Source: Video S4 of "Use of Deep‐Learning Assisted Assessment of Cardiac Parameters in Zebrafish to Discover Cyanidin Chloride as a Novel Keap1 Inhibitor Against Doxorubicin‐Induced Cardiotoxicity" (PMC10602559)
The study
The authors set up a zebrafish larval model of the heart toxicity of doxorubicin, a chemotherapy drug, measure heart function from fluorescence videos with neural networks, and use the model to screen natural compounds.

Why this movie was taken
It is part of the basic description of the model, paired with a separate control movie. It shows one whole Tg(LCR:eGFP) larva in a single panel. The paper does not explain the reporter; this line is generally used to label red blood cells (green). In the model, larvae receive 65 µM doxorubicin plus 10 µM FeCl3 from 30 hours post-fertilization for 30 h, then fresh medium for 40 h, and hearts are filmed at 100 hours under tricaine anaesthesia. Age and anaesthesia for this movie are not stated separately. Frame interval, duration and scale are not given.

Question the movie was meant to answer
What does blood flow through the body look like in a doxorubicin-treated larva, compared with a control larva?

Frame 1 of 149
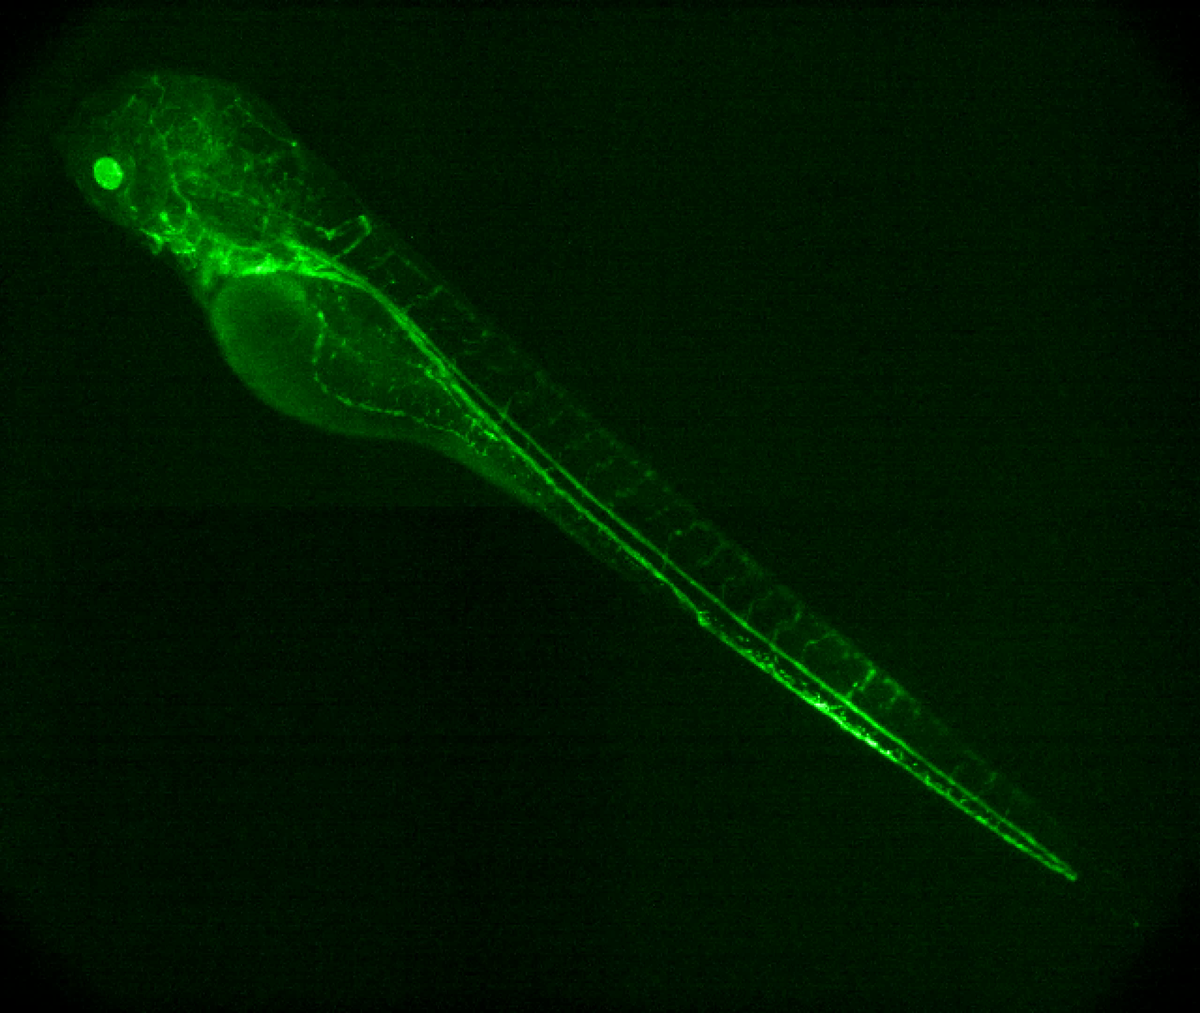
Red blood cells carry the signal here: the globin locus control region drives eGFP in the erythroid lineage, so vessels appear only where labelled cells fill them. In a zebrafish larva, the two-chambered heart, lying between head and yolk, pumps blood through the gill arches into the head and the dorsal aorta. Blood returns from the tail through the caudal and cardinal veins, while intersegmental vessels supply the trunk muscle. Doxorubicin injures heart muscle, in part through iron-dependent oxidative damage and topoisomerase II poisoning. The paired movies ask whether a weakened pump still drives red cells around this circuit.

The larva is most likely the untreated control, although it was filed as the treated one. Its heart lies close against the yolk with no visible swelling of the pericardial sac, and its circulation is connected and rich in red cells. The paper's other blood-flow movie shows a swollen sac and almost no cells in the tail aorta, as severe heart toxicity would give. Here red cells fill the aorta and underlying vein as two continuous tracks to the tail tip, and crowd the vessels around the heart. The intersegmental vessels and the looping subintestinal vessels over the yolk hold sparser, broken lines of cells. Bright clusters in the ventral tail fit the caudal hematopoietic tissue, where erythroid cells lodge or mature, though slowed venous cells could look alike. The lens glows as a uniform disc from an unknown source, and the yolk haze is probably autofluorescence. A single frame cannot separate brisk flow from stasis.

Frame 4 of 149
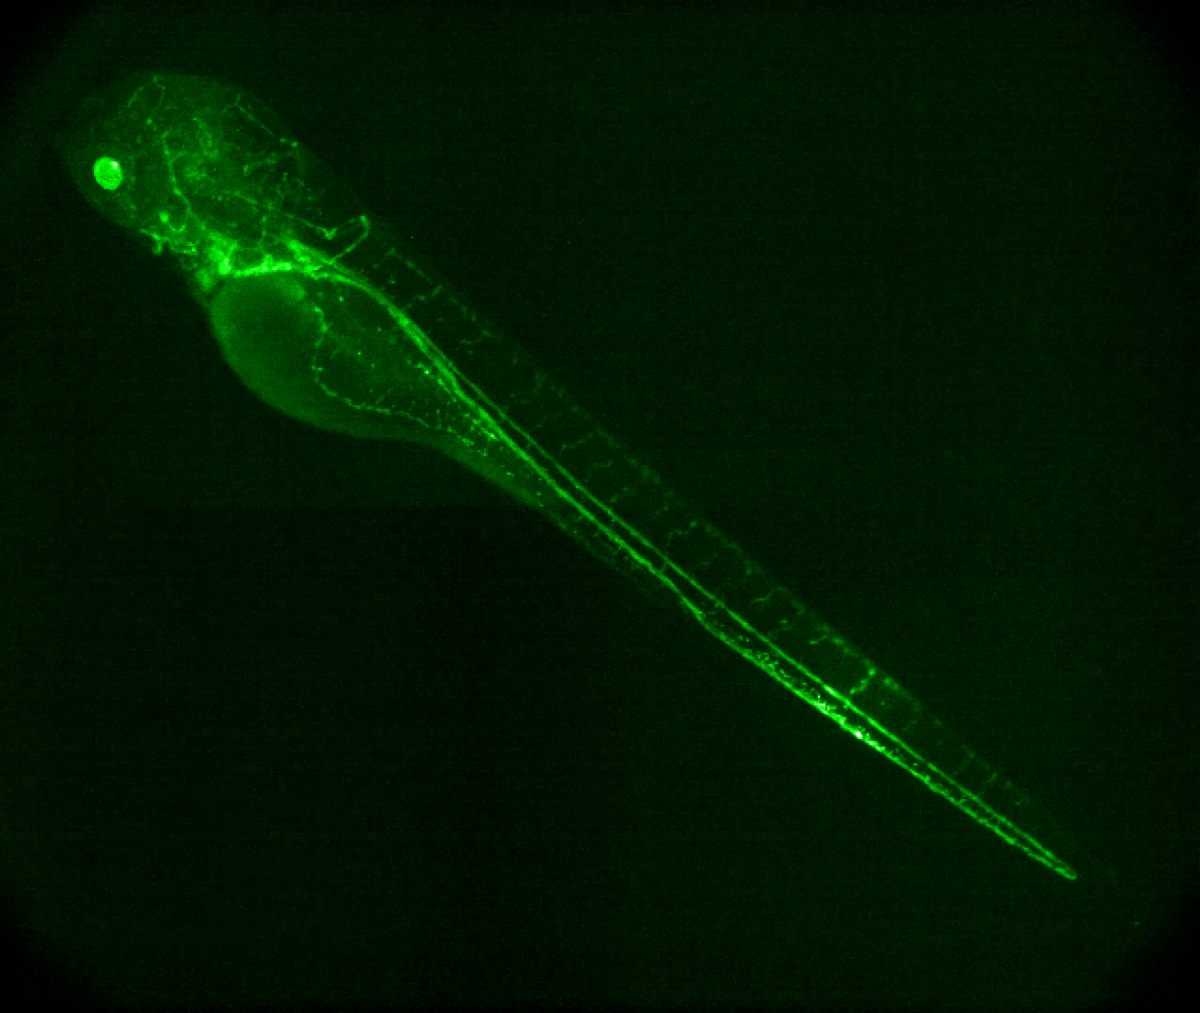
Blood is moving in both directions of the circuit, so the heart is generating enough pressure to perfuse the small vessels as well as the main trunks. The body holds its place while the red cells advance along fixed vessel paths. In the tail, cells in the aorta run toward the tail tip and cells in the vein beneath run back toward the head, each aortic step being about twice as long as a venous one. The beaded line in the subintestinal vessel over the yolk moves steadily forward, as blood draining from the gut toward the liver and heart should. This removes the possibility of stasis left open earlier. Real speeds remain unknown without a time and length scale.

Where the heart and its venous inflow lie, just in front of the yolk, labelled blood builds up toward the head side, probably as the atrium fills, though chamber borders are not resolved. The aorta and main vein remain continuously filled. Several bright clusters in the ventral tail largely keep their places, which favours retained cells in the hematopoietic tissue over free-flowing ones.

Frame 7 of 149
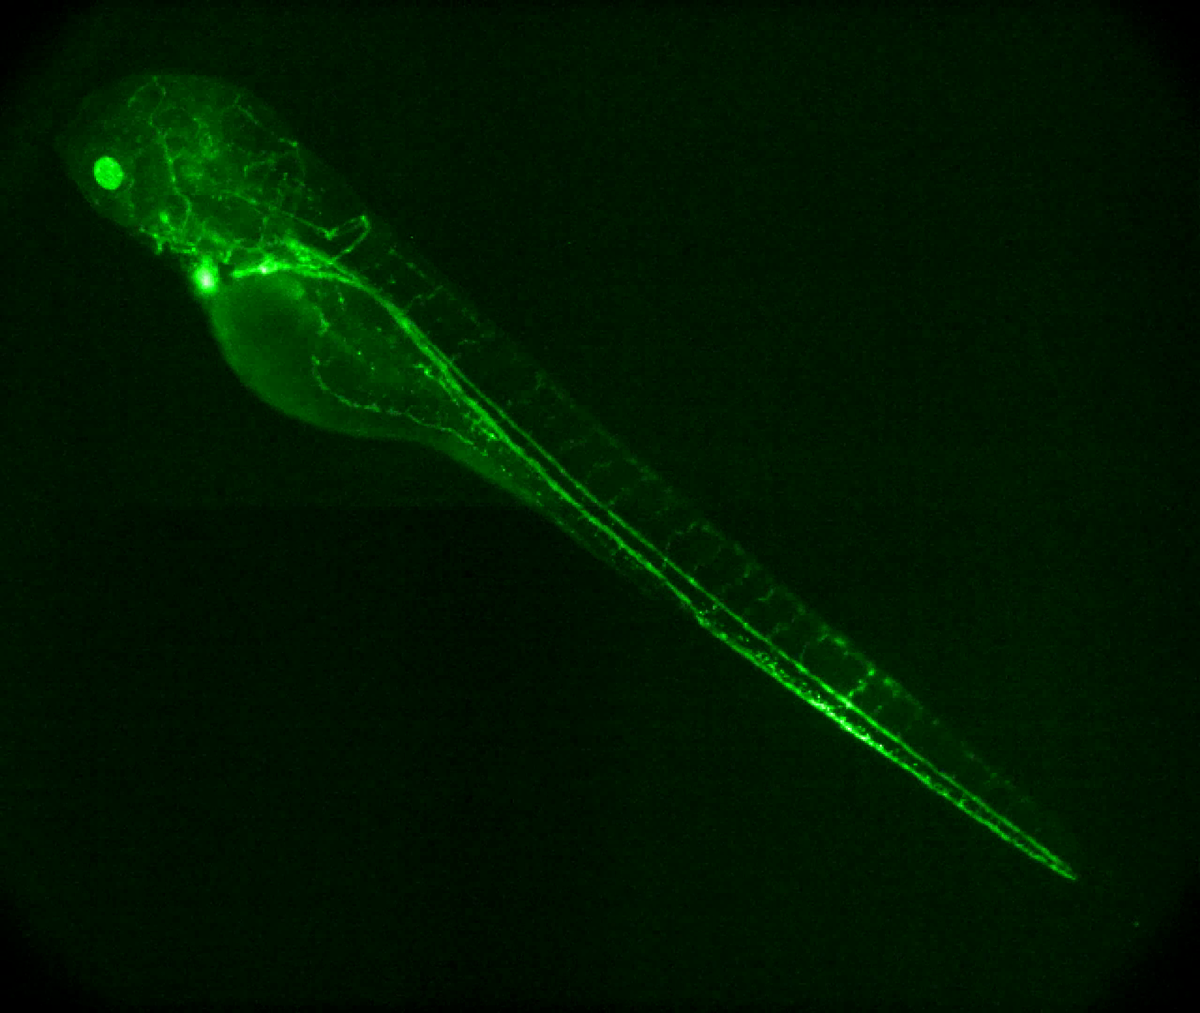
The heart has passed its blood forward: the atrium has probably contracted and filled the relaxed ventricle. At first labelled cells crowd the area between the venous inflow and the gill vessels, while the spot at the front of the yolk stays faint. Within one frame step that ventral spot becomes a compact, bright pool, and its core brightens further as the area behind it empties to a dark gap. The pool's ventral position fits the ventricle and the emptied area fits the atrium, though the walls are unlabelled, so this rests on blood position alone.

The venous column now stops sharply at the gap, with a bright patch along it, as if returning blood briefly waits behind the contracted atrium. The two chambers therefore work in sequence, but filling says nothing about how strongly the ventricle ejects. Downstream, cells in the tail aorta take shorter steps than they did over the previous few frames, as expected while the ventricle fills and nothing is being ejected. The subintestinal line keeps its pace, and the aorta and vein stay filled.

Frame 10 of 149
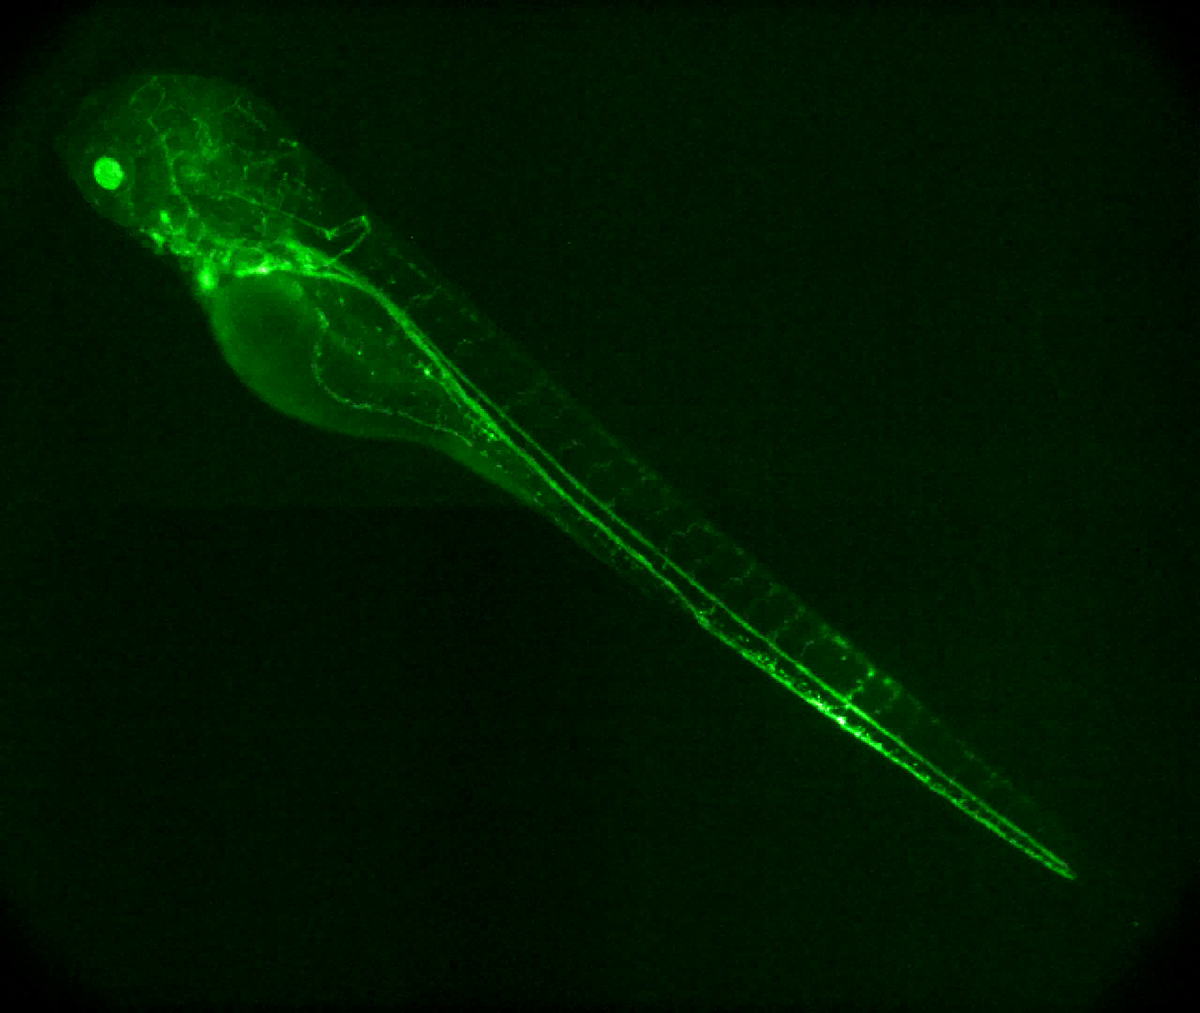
The ventricle has now probably contracted, pushing its blood forward into the outflow tract and gill arches. The ventral pool shrinks only a little at first, then becomes markedly smaller and dimmer in a single frame step. In that same step, labelled red cells thicken and brighten the gill-arch vessels just ahead of it. This opposite change in neighbouring compartments supports the earlier reading of the pool as the ventricle, and fits brief ejection following a fuller phase.

Some blood remains in the ventricle. That could mean an incomplete contraction or simply that ejection is still under way; one unfinished beat cannot decide. Behind it, the dark gap is partly filled with faint signal, possibly the relaxing atrium starting to refill from the still-bright venous column. Cells in the tail aorta still advance by short steps, so the pulse has reached the arches but not yet visibly sped up the tail. The trunk vessels look smoother only because compression removes fine detail here.

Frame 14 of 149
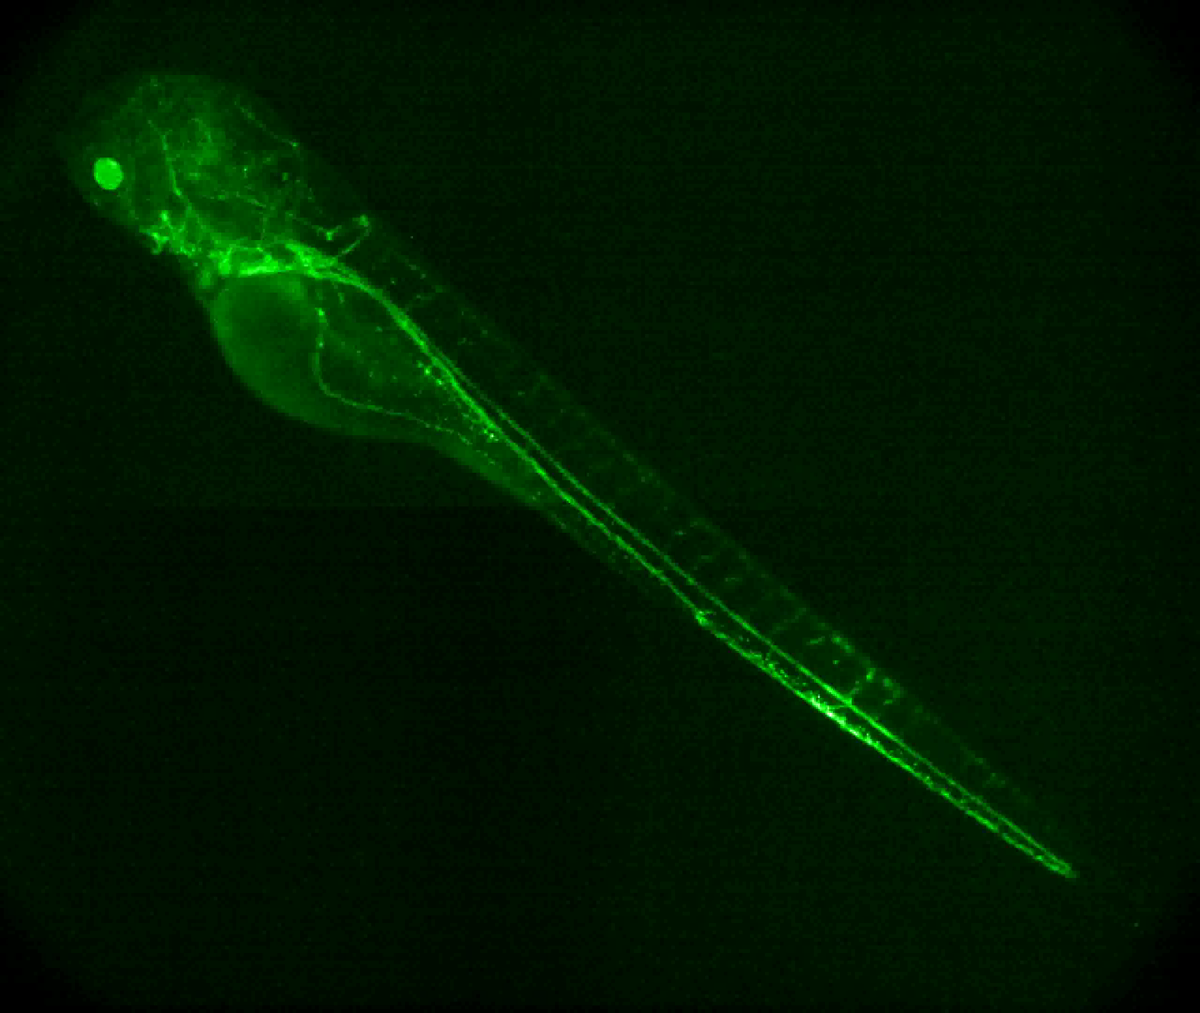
The ventricle has gone on ejecting while the atrium refills behind it. The ventral pool dims further and then leaves only a faint, roughly ring-shaped remnant, so much of the blood noted earlier was still on its way out. This argues against a grossly incomplete contraction. The remnant could be residual blood or haze, and no ejection fraction can be read from it.

Over the same steps, red cells fill the dark gap from the venous side. The bright patch waiting in the venous column fades and spreads forward, as expected when a relaxing atrium accepts returning blood. The opposite phases of the two chambers argue for preserved atrioventricular sequence.

Downstream, the pulse now reaches the tail: aortic cells jump at least about twice as far between images as they did while the ventricle was filling. Gill-arch vessels stay bright, and vessels beneath the jaw and one along the head look fuller, though an image-compression refresh may exaggerate this. The last two frames are the same image repeated, not a pause in the beat.

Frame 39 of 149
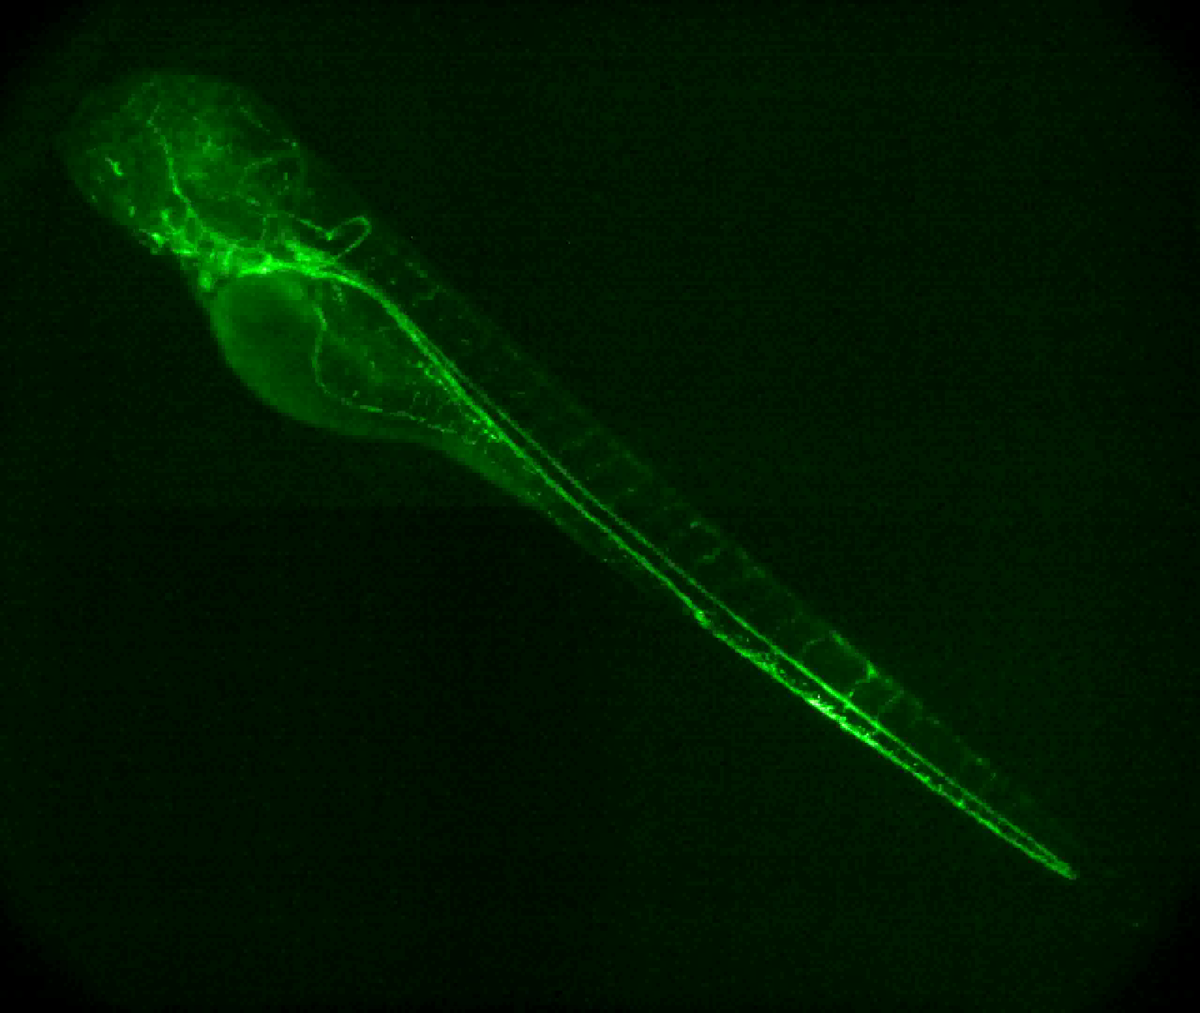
The heart repeats the same ordered beat, so its pumping rhythm persists across this interval. Blood gathers in the probable atrium, passes forward within a few frames into a compact, bright ventricular pool, and leaves a dark gap behind. The pool then dims over several frames while the atrium refills from the venous side. The ventricle again empties to a faint remnant, and each resolved filling is followed by emptying, arguing against obvious conduction block. Without a time scale, neither heart rate nor contraction strength can be judged.

The circulation remains connected: red cells keep moving over the yolk and through the trunk's side vessels, while the brightest ventral-tail clusters stay in place, supporting retained cells.

The lens glow fades away, and a bright spot then shifts along the lens edge and lengthens into a short, curved segment, probably red cells in an eye vessel. A lens signal of its own would not be expected to vanish so quickly. The lens may instead have been relaying light from cells behind it, though eye rotation or a focus change could also alter what it relays.

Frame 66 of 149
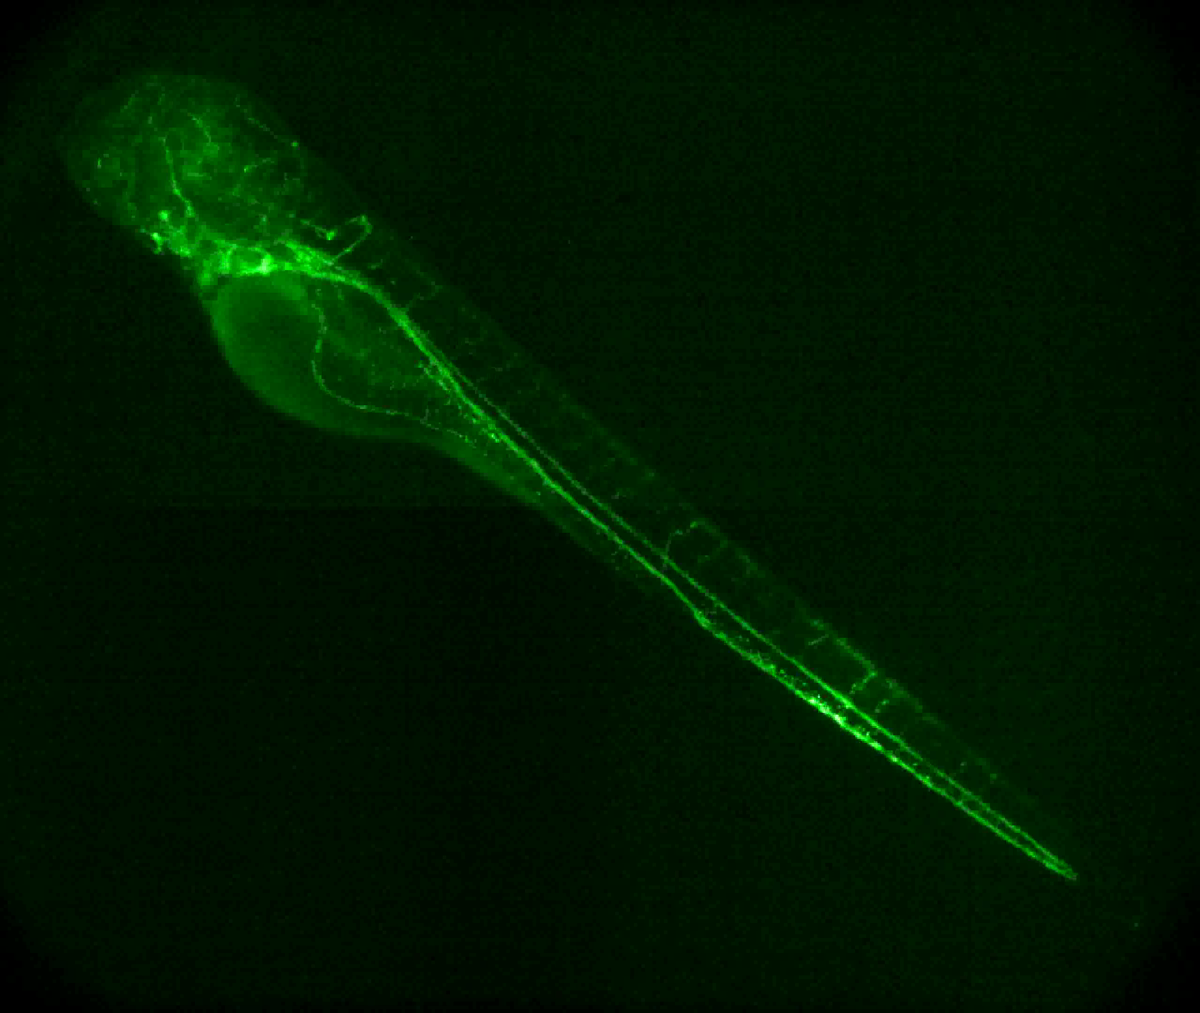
The heart keeps its ordered beat without visible decline. Labelled blood moves from the refilled atrium into a bright ventricular pool, leaving a gap behind, then the ventricle empties while venous blood closes that gap. The latest full cycle takes about 13 frames, and similarly emptied states recur at about that spacing, which fits a steady rhythm, though without a frame interval it gives no heart rate.

Red cells still reach the smallest beds, but intermittently. The curved segment at the lens edge disappears, but short flashes return at the same edge at least twice before a small streak shows on the opposite edge. Single cells passing in turn through an eye vessel fit this better than eye rotation. A trunk intersegmental loop that was dark now carries a line of cells, while the hairpin loop behind the head, probably in the pectoral fin, looks more broken. Such turnover suggests open, sparsely filled capillaries.

The aorta and main vein stay filled, and the ventral-tail clusters persist. Nothing suggests growing venous congestion or loss of perfusion here, but mild contractile weakness would not show at this scale.

